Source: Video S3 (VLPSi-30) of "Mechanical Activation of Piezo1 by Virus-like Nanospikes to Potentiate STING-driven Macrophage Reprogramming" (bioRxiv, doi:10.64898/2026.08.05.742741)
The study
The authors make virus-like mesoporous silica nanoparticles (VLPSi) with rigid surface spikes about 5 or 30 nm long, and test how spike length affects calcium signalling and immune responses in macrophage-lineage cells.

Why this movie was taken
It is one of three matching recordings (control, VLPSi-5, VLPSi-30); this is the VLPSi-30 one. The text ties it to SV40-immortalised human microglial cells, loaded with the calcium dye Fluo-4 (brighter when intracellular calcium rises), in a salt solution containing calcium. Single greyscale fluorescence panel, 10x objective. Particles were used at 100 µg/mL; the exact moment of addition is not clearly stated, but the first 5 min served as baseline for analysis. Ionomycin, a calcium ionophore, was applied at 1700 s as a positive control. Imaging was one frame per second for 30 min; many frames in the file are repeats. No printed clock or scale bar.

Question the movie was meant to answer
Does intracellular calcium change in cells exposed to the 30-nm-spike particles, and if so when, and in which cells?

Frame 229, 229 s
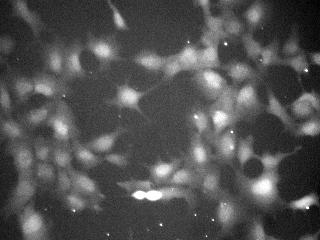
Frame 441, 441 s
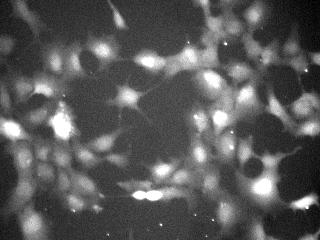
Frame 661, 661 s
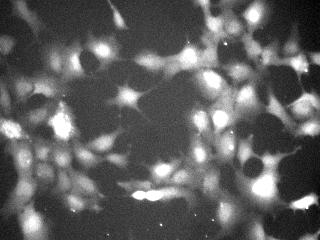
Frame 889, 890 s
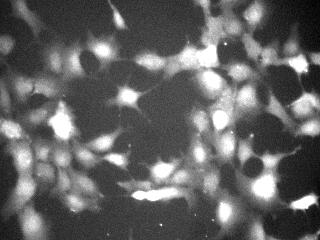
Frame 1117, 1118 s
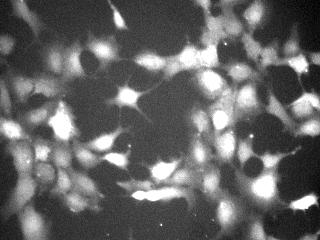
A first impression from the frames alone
Slow climb and abrupt rises may be separate responses. The summary's medians put the slow climb at about 15% in control, 50% with 5-nm spikes and 58% here, while abrupt rises number 3 of 53, 5 of 52 and 26 of 60 cells. So the slow climb tracks particle presence almost regardless of spike length, whereas abrupt rises track the long spikes. Two mechanisms are a possible reading, for example a general particle or bath effect plus local membrane contact. One field per condition limits this.

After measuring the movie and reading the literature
Long-spike field: abrupt calcium jumps, similar end level
In single recordings, sudden rises in calcium-dye brightness occurred in 22 of 56 cells given long-spiked silica particles, 3 of 48 given short-spiked ones and 3 of 45 controls, although both particle fields ended at a similar typical brightness; whether jumps and slow climb have separate causes was not tested and cannot be told here.

The deciding tests, raw replicate fields with smooth silica, calcium-free bath, channel block and store depletion, cannot be run on these files, and one prediction of my own preferred reading failed. The mechanism is therefore untested.

What is seen: microglia-derived cells brighten by a gradual climb and, in some, by a rise within half a minute. Rises above 0.2 occur in 3/45 control, 3/48 short-spike and 22/56 long-spike cells, in three of four long-spike quadrants (the fourth has 1/11). They survive three segmentations, three background corrections, sparse-neighbour cells and a rescale-and-clip test of display contrast. Typical end climb is 0.26, 0.60 and 0.62, with no detectable difference between particle fields (p=0.98). The first reader's numbers are essentially right for these three fields.

What weakens "separate responses": the similarity of climb depends on time and baseline. Long-spike cells lead at 600 s (0.28 v 0.12) and finish ahead with the paper's baseline on raw fluorescence (p=0.007). Clipping touches 42/56 long-spike cells; unclipped ones finish level with short-spike cells, but number only 14. Jump sizes are graded (0.037, 0.079, 0.129) and best fitted by one class, not two.

What weakens my alternative, a single process with jumps as its steep end: if jumps arose by the climb crossing a threshold, cells should be high beforehand. Once earlier jumps are excluded, only 11/16 long-spike cells are above their contemporaries (p=0.21), and early rise does not predict later jumping (rho -0.02); short-spike cells show it in 6/6. The gradual remainder does not rank with jump size in the long-spike field (rho -0.15), though it does in control (0.61).

The paper plots averages. Over three batches they rise earlier and higher with long spikes (Fig 2), and in iMGLs Piezo1 knockout removes most of the gradual climb (Fig 3), against a purely nonspecific climb. Its text already suggests a trigger followed by secondary cascades. Per-cell jumps were not found; Fig S2 could not be viewed. The nearest opened paper, PMC5670529, already shows a delayed silica calcium rise with a transient start. What remains new is a count of jumps by spike length in one field each.

Judgement (inference): one graded response 0.38, field or preparation difference 0.30, two mechanisms 0.27, artefact alone 0.05. The observation stands for these cells; its cause does not follow from it.

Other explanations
A. Two separable mechanisms (first reader), about 0.27. For: similar end climb but 22/56 v 3/48 jumps; no within-cell link in V30 (rho -0.15; clean pre-jump test 11/16, p=0.21; early rise rho -0.02). Against: unimodal graded jump sizes; the features are linked in control (rho 0.61) and weakly in V5 (0.27, p=0.07); paper batches do not show spike-independent climb; the gradual climb is itself largely Piezo1-dependent in iMGLs (different cells).
B. Field or preparation differences (density, dye load, cell state, particle settling), about 0.30. For: n=1 field per arm; V30 densest; one V30 quadrant has only 1/11 jumps; fractional rise falls with brightness in each field (rho -0.4 to -0.6); contrast differs between files (noise-v-signal slope 0.05 / 0.09 / 0.13). Against: no relation to neighbour number within V30 (rho -0.14, p=0.32); low-density cells keep the contrast; paper batches order the arms the same way for average amplitude, though jumps are not counted there.
C. Display or measurement artefact alone, about 0.05. Rescaling and clipping V5 to V30 brightness leaves steps 6/3/1 and climb 0.60, so contrast does not create jumps. But clipping does blunt large signals (V5 ionomycin rise 0.27 falls to 0.16; V30 has 0.13), so equal end climb is weakly supported.
D. Bath, illumination or dye drift explains only a small common part: control non-step cells climb 0.17 after a 300-s fall.

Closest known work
Nearest opened: PMC5670529 (searched passages): silica nanoparticles raise basal calcium in airway epithelial cells (EC50 about 99 ug/mL) after a delay and with a transient initial phase, TRPV4-independent. Same: silica, similar dose, delayed rise with transient plus raised level. Differs: different, epithelial cells; no spike-length comparison or jump counting in the passages read. Left as new: only the per-cell count of abrupt rises by spike length (22/56 v 3/48) beside similar end climb, in one field each.
PMC5807366 (opened, searched passages): 50-nm silica depolarises 28/32 GT1-7 neurons with oscillating or sustained patterns and cites earlier reversible calcium oscillations. Same: cell-to-cell differences. Differs: excitable cells, electrical readout.
PMC13564879 (opened): VLPSi-5/30 in NK/monocyte work; nothing on calcium or Piezo1 found.
PMC11984835 (opened): spiky silica shell; no match for calcium or Piezo.
Abstract openings only: PMC9199162 (microglial Piezo1), PMC4580325 (cell density alters calcium pattern), PMC12118625 (Piezo1 flickers and cumulative influx). Ten searches only.

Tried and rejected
Failed: pre-jump elevation in V30 (20/25 in a check became 11/16, p=0.21, once earlier jumps were excluded). Failed: early rise predicting later jumps (rho -0.02). Failed: a two-class split of jump sizes (BIC favours one component). Largely withdrawn: a biological plateau in V30; late climb is 0.10 v 0.29 in all cells but 0.20 v 0.31 in unclipped cells (p=0.045, 14 v 34) and 0.08 in clipped V30 cells. Drift, splices, segmentation, background choice, contrast and clipping do not make the jumps. Neighbour number: no relation in V30. Spread between neighbouring jumpers: 195 v 254 s, p=0.15. Unclipped non-step V30 cells number only 4, too few to measure a jump-free climb there. Absolute calibration was not possible.

